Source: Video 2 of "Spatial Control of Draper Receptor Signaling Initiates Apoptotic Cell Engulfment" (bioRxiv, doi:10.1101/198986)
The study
The authors transfect cultured Drosophila S2 cells with Draper, a fly receptor for engulfing dying cells, and replace the dying cell with an artificial membrane containing phosphatidylserine (PS), a lipid exposed on dying cells. They use this simplified system to study how the receptor is switched on.

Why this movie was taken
To view the receptor directly at the membrane facing its ligand. An S2 cell expressing Draper-GFP was allowed to settle on a flat supported lipid bilayer containing 10% PS, on glass. It was imaged live by TIRF microscopy, which illuminates only about 200 nm above the glass. Single panel, one channel in grey: brighter means more Draper-GFP near the bilayer. The bilayer itself is not shown. The paper calls the large bright central patch the central synapse. One frame every 15 s; the printed clock (min:sec) runs from 00:00 to 24:45, but time since the cell landed is not stated. Scale bar 5 µm.

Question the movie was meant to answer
How is Draper-GFP distributed over the cell surface touching the PS bilayer, and does this distribution change over time?

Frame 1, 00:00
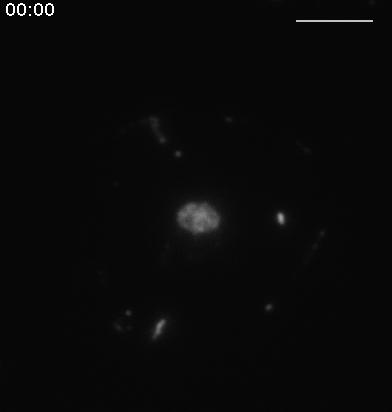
Draper is a single-pass receptor that lets fly glia and other phagocytes recognise dying cells. Its extracellular domain binds PS exposed on the corpse; in other work, its cytoplasmic tail is then phosphorylated by Src-family kinases and recruits the Syk-family kinase Shark, which drives actin remodelling and engulfment. Here the S2 cell meets a flat, fluid PS bilayer instead of a corpse, so it cannot finish swallowing its target, and the receptor can be watched in the contact plane. The experiment asks whether ligand binding gathers Draper spatially, and whether that arrangement is stable.

The cell has already engaged the bilayer: Draper-GFP is concentrated in one oval synapse about 3 µm by 2 µm, uneven inside, which suggests many smaller clusters packed together. Separate small puncta and short rods of receptor lie several micrometres out, loosely ringing the synapse, and probably mark smaller contacts near the edge of the cell's footprint. Between them Draper is nearly undetectable, either because receptor is depleted there or because that membrane arches above the TIRF field. GFP reports only receptor position, so whether these clusters are phosphorylated cannot be read here, nor can one frame show whether the outer clusters feed the centre.

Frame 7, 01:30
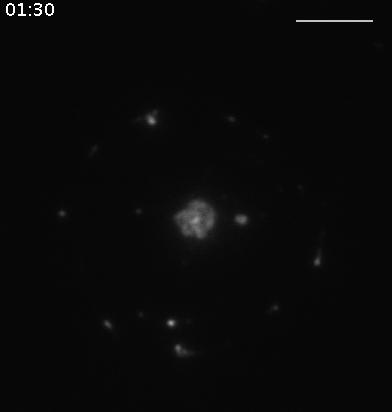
Draper is being gathered on two scales: diffuse receptor at the cell's margin coalesces into compact clusters, and at least one large cluster is carried toward the central synapse. That cluster starts about 5.5 µm from the synapse centre and ends about 3 µm away, advancing a little under 2 µm per minute. Such persistent, directed travel argues against free diffusion and fits drag by retrograde actin flow, though actin is not imaged here. Membrane retraction could also contribute.

Around the footprint, thin streaks of Draper, some following its curved edge, shorten into brighter puncta, and a second cluster appears peripheral to an existing one. PS-bound receptors probably nucleate there and merge. Transport is not uniform: other peripheral clusters barely approach the centre.

The synapse changes from oval to more lobed without clearly growing, so its clusters seem to rearrange while holding together. No outer cluster has yet visibly fused with it, so delivery remains likely but unproven.

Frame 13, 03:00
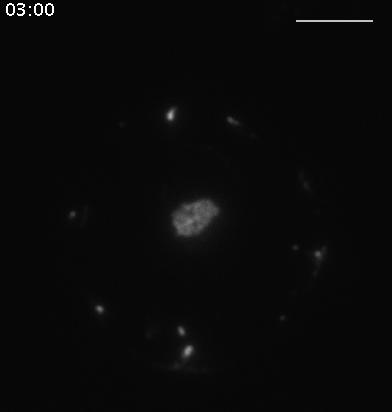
Draper is now visibly being delivered to the central synapse by cluster fusion, settling the point left open earlier. The large inbound cluster keeps moving at about 2 µm per minute, touches the synapse by 02:15, remains a distinct knob for another frame and is then absorbed, leaving the synapse elongated toward the arrival side. A smaller punctum also closes in from the opposite side and disappears at the edge by 02:30, probably by merging. Convergence from opposite sides argues against whole-cell drift and strengthens the case for centripetal actin flow.

The knob's smoothing within about half a minute suggests that receptors can rearrange after contact, although the persistent grain suggests packed clusters rather than a uniform sheet.

At the margin, a small cluster separates from a streak after 02:15 and begins edging inward, perhaps the next delivery. Other peripheral clusters slide along the edge or wander, so probably only some become coupled to inward flow.

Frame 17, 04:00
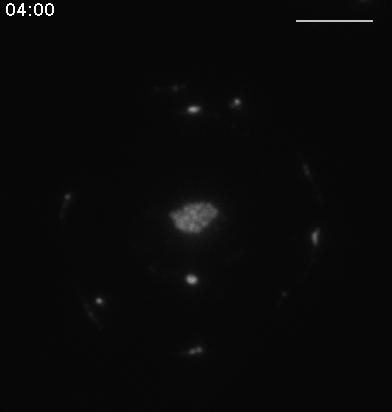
Draper clusters are now merging on the way in, before reaching the central synapse. Two clusters lie on almost the same inward path. The leading, smaller one travels at about 3.4 µm per minute, while the brighter one behind speeds up to about 5, catches it by 03:45 and fuses into one compact cluster 4 µm from the synapse centre by 04:00. This outpaces the earlier delivery and fits retrograde actin flow of a few µm per minute known in spread S2 cells. The unequal speeds suggest that clusters couple to that flow differently, or that the bridge between them contracts.

The trailing cluster draws out a tail of receptor toward the margin, which breaks; fresh puncta then form near its origin, so the edge probably keeps nucleating clusters.

Other clusters stretch, split and recompact without net inward progress. The small cluster I proposed as the next delivery instead fades out of view, whether by dispersing or leaving the TIRF field. The synapse reshapes without clear growth.

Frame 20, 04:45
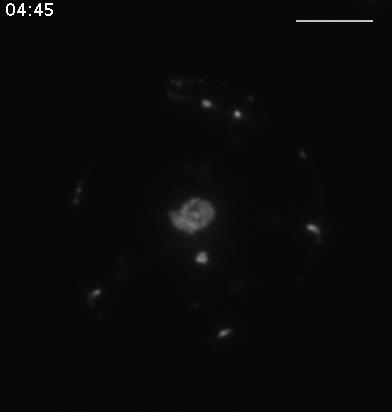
The fused Draper cluster is still carried toward the central synapse, but it slows as it approaches. It covers about 0.7 µm in the first 15 s and under 0.3 µm in the last, and ends nearly 3 µm from the synapse centre. Slower actin flow near the cell centre, as known from other spread cells, would explain this; weaker coupling to that flow is another possibility. The cluster stretches along its path and then broadens, so it is deformable.

The synapse reorganises internally. Between 04:30 and 04:45 its packed grain gives way to a dimmer interior around a central spot, and a notch opens on one side. Receptor may have moved outward within the patch, or membrane there may have lifted partly out of the TIRF field. One frame cannot separate these.

At the margin, a doublet merges by 04:15, and a cluster beside a streak shifts toward it as the streak vanishes, probably by absorbing it. Other clusters mostly slide along the edge while fresh streaks appear, so peripheral clustering continues.

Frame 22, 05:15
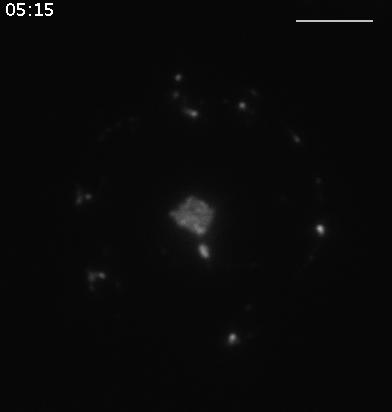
Draper's inbound cluster is still approaching the central synapse, but now at only about 1 µm per minute, extending the slowdown seen earlier. It draws out along its path, and the synapse pushes a bright corner toward it, so the gap between them halves to roughly 0.6 µm without contact. Facing deformation fits local pulling or membrane strain between two receptor-rich contacts; lateral actin flow could do the same.

Inside the synapse, the dim interior and notch largely fill by 05:00, and the outline becomes angular by 05:15. The ring-like arrangement was therefore a brief fluctuation, from receptor rearrangement or membrane height.

At the margin, streaks condense into puncta. On one side, puncta move inward and leave fainter receptor at the edge, one gaining about 1 µm on the synapse. Clusters on the opposite side compact but shift slightly outward. Centripetal transport is thus uneven, and local edge retraction and advance probably contribute.

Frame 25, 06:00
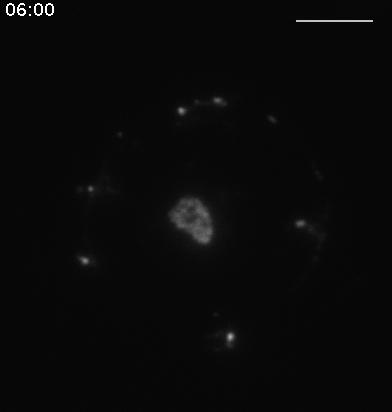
Draper's slow inbound cluster fuses with the central synapse, a second large delivery. It rounds up beside the patch at 05:30, joins it as a foot-like knob by 05:45, and by 06:00 forms a tapered lobe no brighter than its surroundings. Receptors in the cluster have probably spread into the patch, although a change in membrane height could also dim it. A dimmer interior returns as well, so what I called a brief fluctuation now looks recurrent.

Another peripheral cluster, nearly still at first, then moves about 1.3 µm inward, reaching roughly 3 µm per minute and trailing faint receptor toward the margin. This delayed start fits coupling to retrograde actin flow, or local edge retraction.

Elsewhere, an outer punctum travels about 2 µm inward and merges with a brighter cluster that barely advances. Two neighbouring clusters slide along the edge, and one group opposite compacts but shifts outward, so clustering does not by itself ensure inward transport.

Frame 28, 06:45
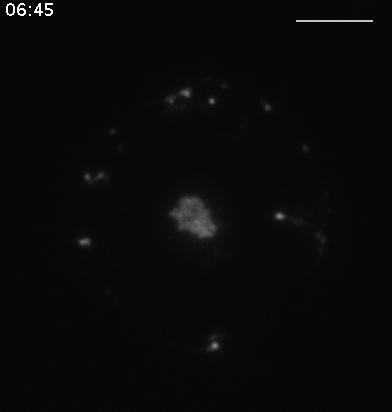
Draper's newest inbound cluster is decelerating well outside the central synapse. It moves at about 3 µm per minute at first and under 1 by the last step, stopping about 5.5 µm from the synapse centre. The earlier cluster slowed much closer in, so slower flow near the centre cannot be the whole explanation. A chain of receptor about 3 µm long still runs from this cluster to the margin and may restrain it; weaker coupling to actin flow would also fit.

The synapse stays deformable after delivery. The new lobe narrows into a distinct arm beside a ring-like body by 06:30, then broadens as the notch and dim interior largely fill by 06:45. Receptor redistribution is likely, though membrane height could contribute.

At the margin, a diffuse streak condenses into a punctum without moving inward. Several other clusters slide 1 µm or so along the edge, and linked ones split and regroup, so clustering again outpaces delivery; no cluster joins the synapse.

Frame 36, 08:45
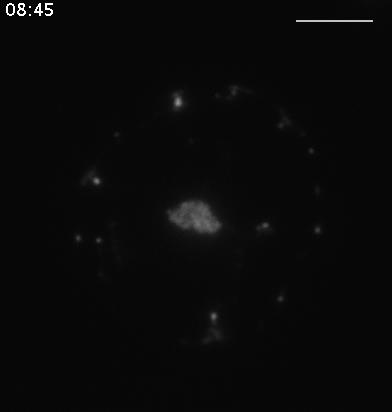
Draper transport proves reversible: no cluster reaches the central synapse, and one that starts inward is carried back out. That cluster, on one flank, moves about 2.3 µm inward at roughly 3 µm per minute, pauses by 07:30, then dims and retreats about 1.5 µm while a new punctum forms behind it at the margin. Retrograde actin flow alone would not reverse it. Marginal receptor on that flank does not advance meanwhile, so recoil of stretched membrane is a better guess than edge advance; outward actin waves, which carry receptor microclusters away from the centre in T cells (PMC12936205), are another.

On the opposite flank, the stalled cluster stays put until 07:45, then gains nearly 1 µm, dimming as it elongates. Its chain to the margin is gone by 07:30, with a punctum left at the edge. The order fits release from a tether, but the delay leaves this unproven.

Elsewhere, a doublet fuses by 08:30 and then jumps inward, leaving a diffuse tail, and a cluster on a further flank moves about 1.5 µm inward after 08:15, also leaving receptor behind. Another fused cluster barely advances, so fusion does not guarantee transport. The synapse rounds up around a dim interior, then fills and elongates without clear growth, so its receptors keep rearranging without new delivery.

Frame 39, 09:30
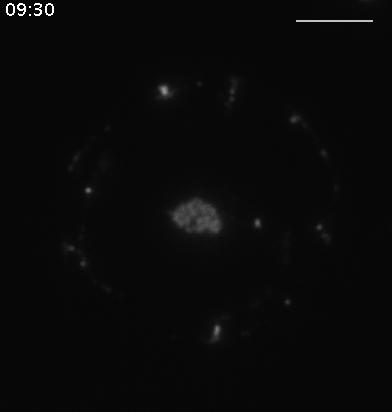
The cell is probably spreading over the PS bilayer, carrying its peripheral Draper clusters outward. Receptor at opposite margins moves apart and the ring widens from roughly 16 to 18 µm, so whole-cell drift cannot explain it. Thin marginal arcs of Draper appear farther out, consistent with edge advance that exposes fresh PS; the edge itself is unlabelled.

Edge advance could therefore explain the reversals in this interval, though not the earlier one, when marginal receptor did not move out. One flank cluster moves 0.7 µm inward by 09:00, trailing a beaded chain to the margin. It then retreats about 1.1 µm as the chain disappears, which also fits recoil of a receptor-rich strand. Another cluster backs out about 1 µm and rejoins receptor at the edge by 09:30.

The formerly stalled inner cluster instead sheds an outward tail, compacts and gains 0.5 µm, reaching 4 µm from the synapse centre. Inward transport therefore persists inside the spreading edge. The synapse receives no delivery; its interior becomes patchier, again without clear growth.

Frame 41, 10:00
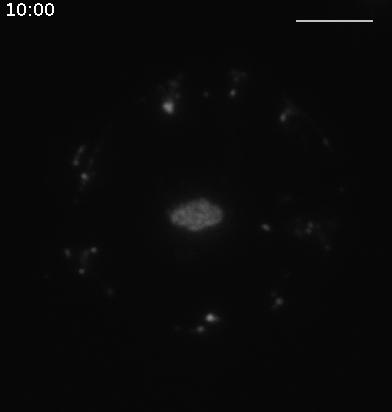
Peripheral Draper clusters are being drawn inward on several sides at once, so the outward shift of the previous interval gives way to centripetal transport. The brightest cluster and one on the opposite margin move slowly until 09:45, then each jumps about 0.8 µm, roughly 3 µm per minute. Faint receptor stays behind at or beyond their starting points, so edge retraction is unlikely to explain this; retrograde actin flow fits better. The second cluster splits as it moves, leaving a punctum behind, so only part of it seems coupled to the flow.

The inner cluster does the reverse, dimming and backing out about 0.5 µm to 4.5 µm from the synapse centre. This weakens my view that inward transport is reliable inside the spreading edge. Marginal puncta on that flank move inward, so contraction of material between them could draw the two together.

The synapse fills its notch and dark gaps, becoming lens-shaped without delivery or clear growth, consistent with internal receptor rearrangement, though membrane height may contribute.

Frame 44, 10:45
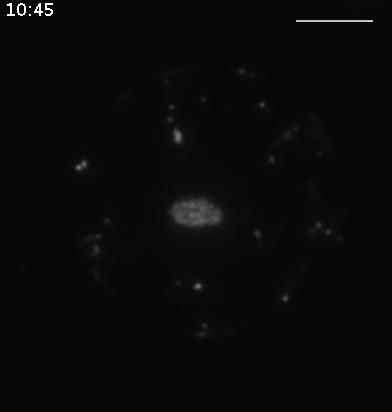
Inward Draper transport continues on three sides at once, with peak speeds of about 3–4 µm per minute. The brightest cluster advances about 2 µm, to 5.2 µm from the synapse centre. The one opposite gains nearly as much and reaches 4.8 µm, while a third, on another flank, covers 2.5 µm at a steady pace. Faint receptor arcs persist at the footprint's outer margin, so retrograde actin flow explains this convergence better than edge retraction.

The brightest cluster pulls away from a trailing streak that breaks into beads by 10:45. It moves fastest while separating and slows to about 2 µm per minute afterwards, which weakens my idea that such strands are the main brake.

The inner cluster's retreat ends and it moves about 0.5 µm back inward in the last step. Other receptor stays peripheral: on one flank, puncta merge by 10:30, then resolve into a doublet without advancing. The synapse bulges, then flattens without delivery or clear growth, so it still deforms as a cohesive patch.

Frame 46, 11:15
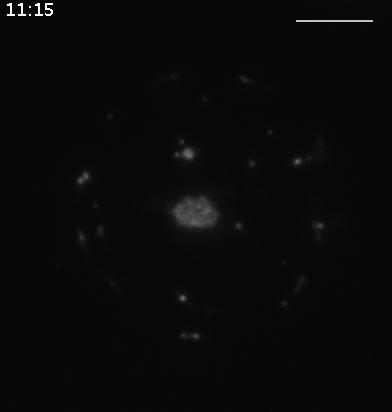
Draper convergence continues, but not everywhere. The brightest cluster speeds up from about 2 to 3 µm per minute and ends 3.9 µm from the synapse centre. Two beads, probably fragments of its broken trailing streak, appear to travel faster still and catch up beside it. Contraction of residual connecting membrane would explain this; stronger coupling of small clusters to actin flow, or less drag from bound PS, are alternatives.

The inner cluster sheds its tail and resumes steady transport at about 2.4 µm per minute, reaching 3 µm from the centre, roughly 1 µm short of the synapse edge. The flank cluster also advances 1.1 µm, while diffuse receptor behind it condenses into a bright new cluster. Conversely, the cluster opposite the brightest slides sideways and backs out 0.8 µm to 5.6 µm, so transport there is again reversible.

The synapse shortens and thickens without delivery or obvious area change, consistent with its receptors rearranging as a cohesive patch.

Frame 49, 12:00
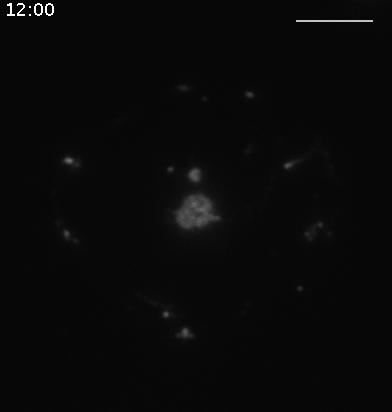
Draper reaches the central synapse in a third visible delivery, this time by the inner cluster that earlier stalled and backed out. It covers about 0.8 µm by 11:30, a little over 3 µm per minute, then slows, touches the patch by 11:45 and forms a tapering arm joined to it by 12:00. Earlier reversal therefore did not prevent delivery. Total synapse area does not clearly grow, as expected from so small a cargo.

The brightest cluster slows to about 2 µm per minute and ends 2.4 µm from the synapse centre, still separate. It probably absorbs one accompanying bead, while the other slides sideways, so the beads were not uniformly reeled in. The former inbound flank cluster fades, by dispersal or leaving the TIRF field.

Peripheral clusters on one side move outward by about 1 µm, while others on the opposite side move inward, one trailing receptor to the margin. Local edge advance probably competes with retrograde actin flow there, since the synapse itself hardly shifts.

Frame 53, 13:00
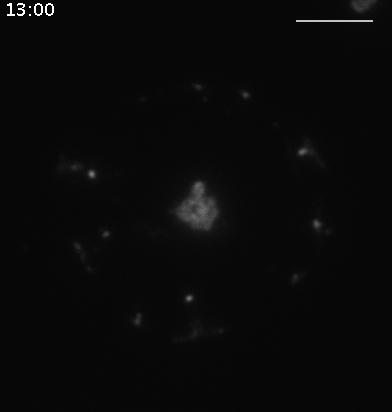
Draper is visibly delivered to the central synapse for a fourth time, by the brightest cluster. It stretches along its path by 12:15, closes on the synapse by 12:30, is joined by a narrow neck by 12:45, and then shortens into a thicker knob. The bead that had slid sideways probably attaches to its outer end by 12:30, so that detour only delayed its capture. The previous delivery's arm is already absorbed by 12:15, without clear growth, again suggesting receptor mixing within the patch.

Three peripheral clusters on adjoining sides then start inward after 12:15–12:30, gaining roughly 2 µm each at up to 4–5 µm per minute. Each leaves faint receptor at the margin, which favours retrograde actin flow over edge retraction. Their similar timing hints at a shared regional surge in flow or contraction.

The opposite flank differs: one cluster backs out about 1 µm and rejoins marginal receptor. Another streak collapses into a punctum that slides along the edge, so transport remains regional.

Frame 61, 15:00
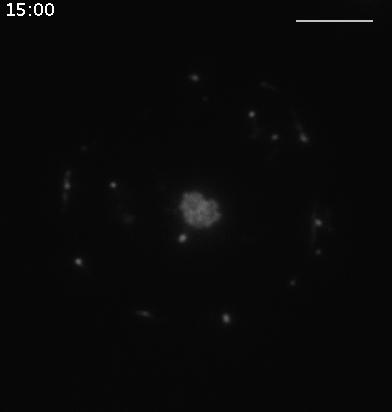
Draper's regional surge reverses before inward transport resumes and a probable fifth delivery nears the central synapse. By 13:45 all three clusters that had led inward slip back by roughly 0.6 to 1.3 µm. Marginal receptor on those flanks moves outward by up to about 1 µm over the same minute, so local edge advance probably contributes.

Their fates then differ. One keeps dimming as it retreats and is lost by 14:00. Another, about 1 µm back at its farthest, probably merges by 14:00 with a neighbouring doublet that stretches inward from the margin. The compact product peaks near 4.5 µm per minute, then averages about 3, and ends roughly 2 µm from the synapse centre, still separate. The third turns round and gains about 2 µm by 14:45. The return fits retrograde actin flow, now interrupted rather than steady.

On the opposite flank, a cluster stretches inward and splits by 14:15; its inner part then drifts sideways and partly back. At the margin, streaks condense into puncta, one sliding along the edge as it moves inward.

The synapse absorbs the fourth delivery's knob by 14:00. Its area, swollen while the knob was attached, falls by about 13%, so the patch contracts back after taking up its cargo, then becomes notched and two-lobed.

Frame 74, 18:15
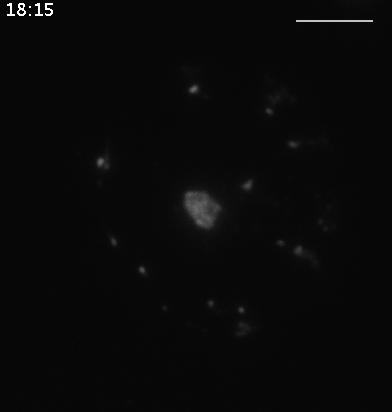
Draper is delivered to the central synapse for a fifth time: the waiting cluster docks as a knob by 15:30, becomes a bright corner by 16:00 and is indistinguishable by 17:15. The synapse ends wedge-shaped without clear growth, again suggesting receptor mixing.

Centripetal transport then resumes on several flanks, though not for every cluster. One leading cluster backs out about 1.5 µm between 16:00 and 16:45, dimming, and has probably rejoined receptor near the margin, more than 2 µm out, by 17:00. Its neighbour advances at roughly 3.5 µm per minute after 17:15, then slows, ending about 3.4 µm from the synapse centre.

Marginal clusters divide as they leave. On two sides, a compact part pulls inward after 16:30 while diffuse receptor left behind condenses into a second cluster that follows. The edge therefore probably supplies receptor repeatedly, with retrograde actin flow carrying it in. Elsewhere, a streak collapses into a punctum by 16:00 and later moves almost 2 µm inward; little receptor remains behind it, so local edge retraction could contribute.

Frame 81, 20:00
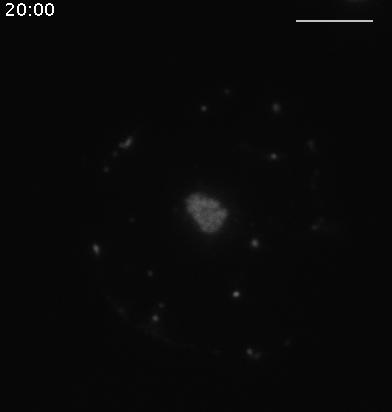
Draper is delivered to the central synapse a sixth time, by the cluster that was already slowing. It approaches at only about 1.5 µm per minute, touches the patch by 19:30, forms a pointed arm by 19:45 and shortens to a blunt corner by 20:00. The synapse again deforms locally without clear growth, so receptor probably mixes into it.

Peripheral transport splits by flank. On one side, a cluster first backs out about 0.5 µm, then moves steadily inward at roughly 3 µm per minute from 18:45, ending 3.7 µm from the synapse centre. On an adjoining flank, a marginal cluster merges with diffuse receptor, then divides: its inner part speeds inward while the rest stays at the edge. Retrograde actin flow fits both.

On the opposite side, two clusters move outward by about 1.4 µm and faint marginal arcs appear, while the synapse shifts little. Local edge advance there is likely. Another cluster stretches into beads and slides along the margin.

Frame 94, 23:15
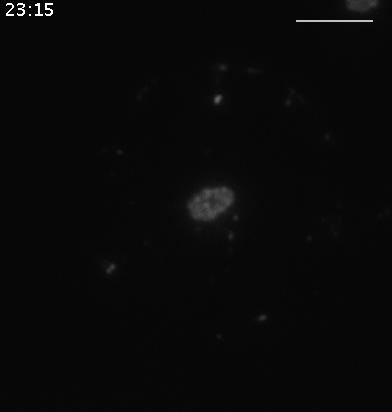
Draper is delivered to the central synapse a seventh time. The inbound cluster slows from about 2.6 to 1 µm per minute, lies just beside the patch at 21:00, touches it as a knob at 21:15 and has blended into a rounded lobe by 21:30. The synapse then smooths into an oval of about 3 by 2 µm, close to its first size despite repeated deliveries. Its mean brightness has fallen rather than risen, which gives no sign of denser packing, though bleaching could hide it; receptor loss is the main alternative.

A second cluster reaches about 3.8 µm from the synapse centre, backs out almost 1 µm by 21:00, then returns to about 2 µm by 22:00 and probably lingers there without docking. Reversal again did not end its approach. From 22:15 another punctum pulls out of diffuse marginal receptor on the same flank and runs in at about 4 µm per minute, fitting retrograde actin flow, so two dim puncta wait beside the patch at 23:15.

The footprint probably shifts early on: marginal receptor advances on one side and draws inward opposite, while the synapse follows by only about 0.5 µm. A cluster on the advancing side moves out about 2 µm, supporting edge advance as one cause of reversal. There, streaks later converge on a bright punctum inside the margin, so peripheral clustering continues.

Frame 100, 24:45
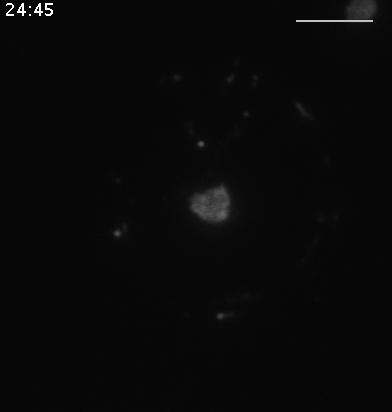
Draper is still being delivered to the central synapse as the movie ends. The two dim puncta beside the patch, probably the cluster that had backed out and the later arrival from the margin, close in one after the other. The first touches the edge at 23:30 and is gone by 23:45. The second leaves a faint streak at 24:00, then disappears into a corner, so both probably merge. The synapse becomes wedge-shaped, its dim interior fills and a point forms with no cluster docked there. Without clear growth, internal rearrangement or a change in membrane height could explain this.

A bright peripheral cluster moves inward at 3–4 µm per minute until 23:45, pauses and elongates, then creeps at about 1, ending 4.1 µm from the synapse centre. This fits uneven coupling to retrograde actin flow. On one flank, a doublet divides; its inner part fades, while the outer part compacts and slides along the margin. Diffuse receptor elsewhere condenses into a streak.

Draper is thus organised in a persistent synapse supplied intermittently by mobile, sometimes reversible, peripheral clusters.

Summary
Draper binds PS and, in other work, is phosphorylated by Src42A and recruits Shark (PMC13578246) to drive engulfment. Facing a flat PS bilayer that it cannot swallow, this cell holds Draper in a central synapse of about 3 by 2 µm, already formed at 00:00 and persisting to 24:45. Around it, diffuse receptor near the margin repeatedly condenses into clusters. Some travel inward at roughly 2–5 µm per minute, often leaving receptor behind, and usually slow before docking. Seven clusters visibly join the synapse, at about 02:15–02:45, 05:45–06:00, 11:45–12:15, 12:45–14:00, 15:30–17:15, 19:30–20:00 and 21:15–21:30, with probable smaller arrivals near 02:30 and 23:30–24:15. Docked clusters blend in. The patch swells by roughly 10–25% around the largest deliveries, then shrinks back, so it shows no lasting growth. Transport is regional and reversible: clusters back out near 07:45–08:45, 09:00–09:30, 13:00–13:45, 16:00–17:00 and 20:30–21:00, some while marginal receptor also moves outward. Retrograde actin flow, with local edge advance and recoil, probably explains these movements, but neither actin nor the cell edge is labelled here. In a companion movie of another cell from the study, F-actin coincides with Draper in peripheral contacts and is depleted under the central synapse during much of its growth.

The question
Draper is unevenly distributed: one persistent, grainy central synapse, a surrounding zone with little detectable receptor, and a changing ring of peripheral clusters. The distribution changes continually, as clusters form, merge, split and sometimes move inward and fuse, while the central accumulation remains. The movie answers this clearly for one cell. The frames at 00:00 and 24:45 show persistence, 05:15 an approaching cluster, 10:00 the wide ring and 13:00 a docked knob. It does not show how the synapse first formed, whether PS is required, whether clusters signal, or what moves them. Dark zones could also be membrane lifted beyond TIRF range.

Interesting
1. The synapse stays near its original size although the seven clusters each carried roughly 3–13% of its signal, together about half. Small cargo alone is therefore unlikely to explain it. Its total signal instead falls by about a quarter, through bleaching, receptor escape or internalisation. In the companion movie the synapse grows for about 10 minutes and then also plateaus. The lack of lasting growth is fairly certain; the balance of gain and loss is not. Photobleaching-corrected intensity, photoconverted clusters and endocytosis inhibitors would test this.

2. Inward transport reverses and differs between neighbouring clusters. Coupling to actin may be intermittent, or edge advance and membrane recoil may compete with flow; in T cells, outward actin waves carry receptor microclusters away from the centre (PMC12936205). I am confident of reversal, less so of its cause. Imaging Draper with actin and a membrane marker, then inhibiting Arp2/3 or myosin II, would separate these.

3. A second Draper-rich patch enters the field's corner at about 12:15, leaves by about 14:45, returns near 18:30 and lies farther inside by 24:45. It is probably the synapse of a neighbouring cell shifting into view, so its apparent growth is not evidence of synapse assembly. Wider imaging from first contact, with PS-free bilayers as a control, would show whether synapses form and grow this way.

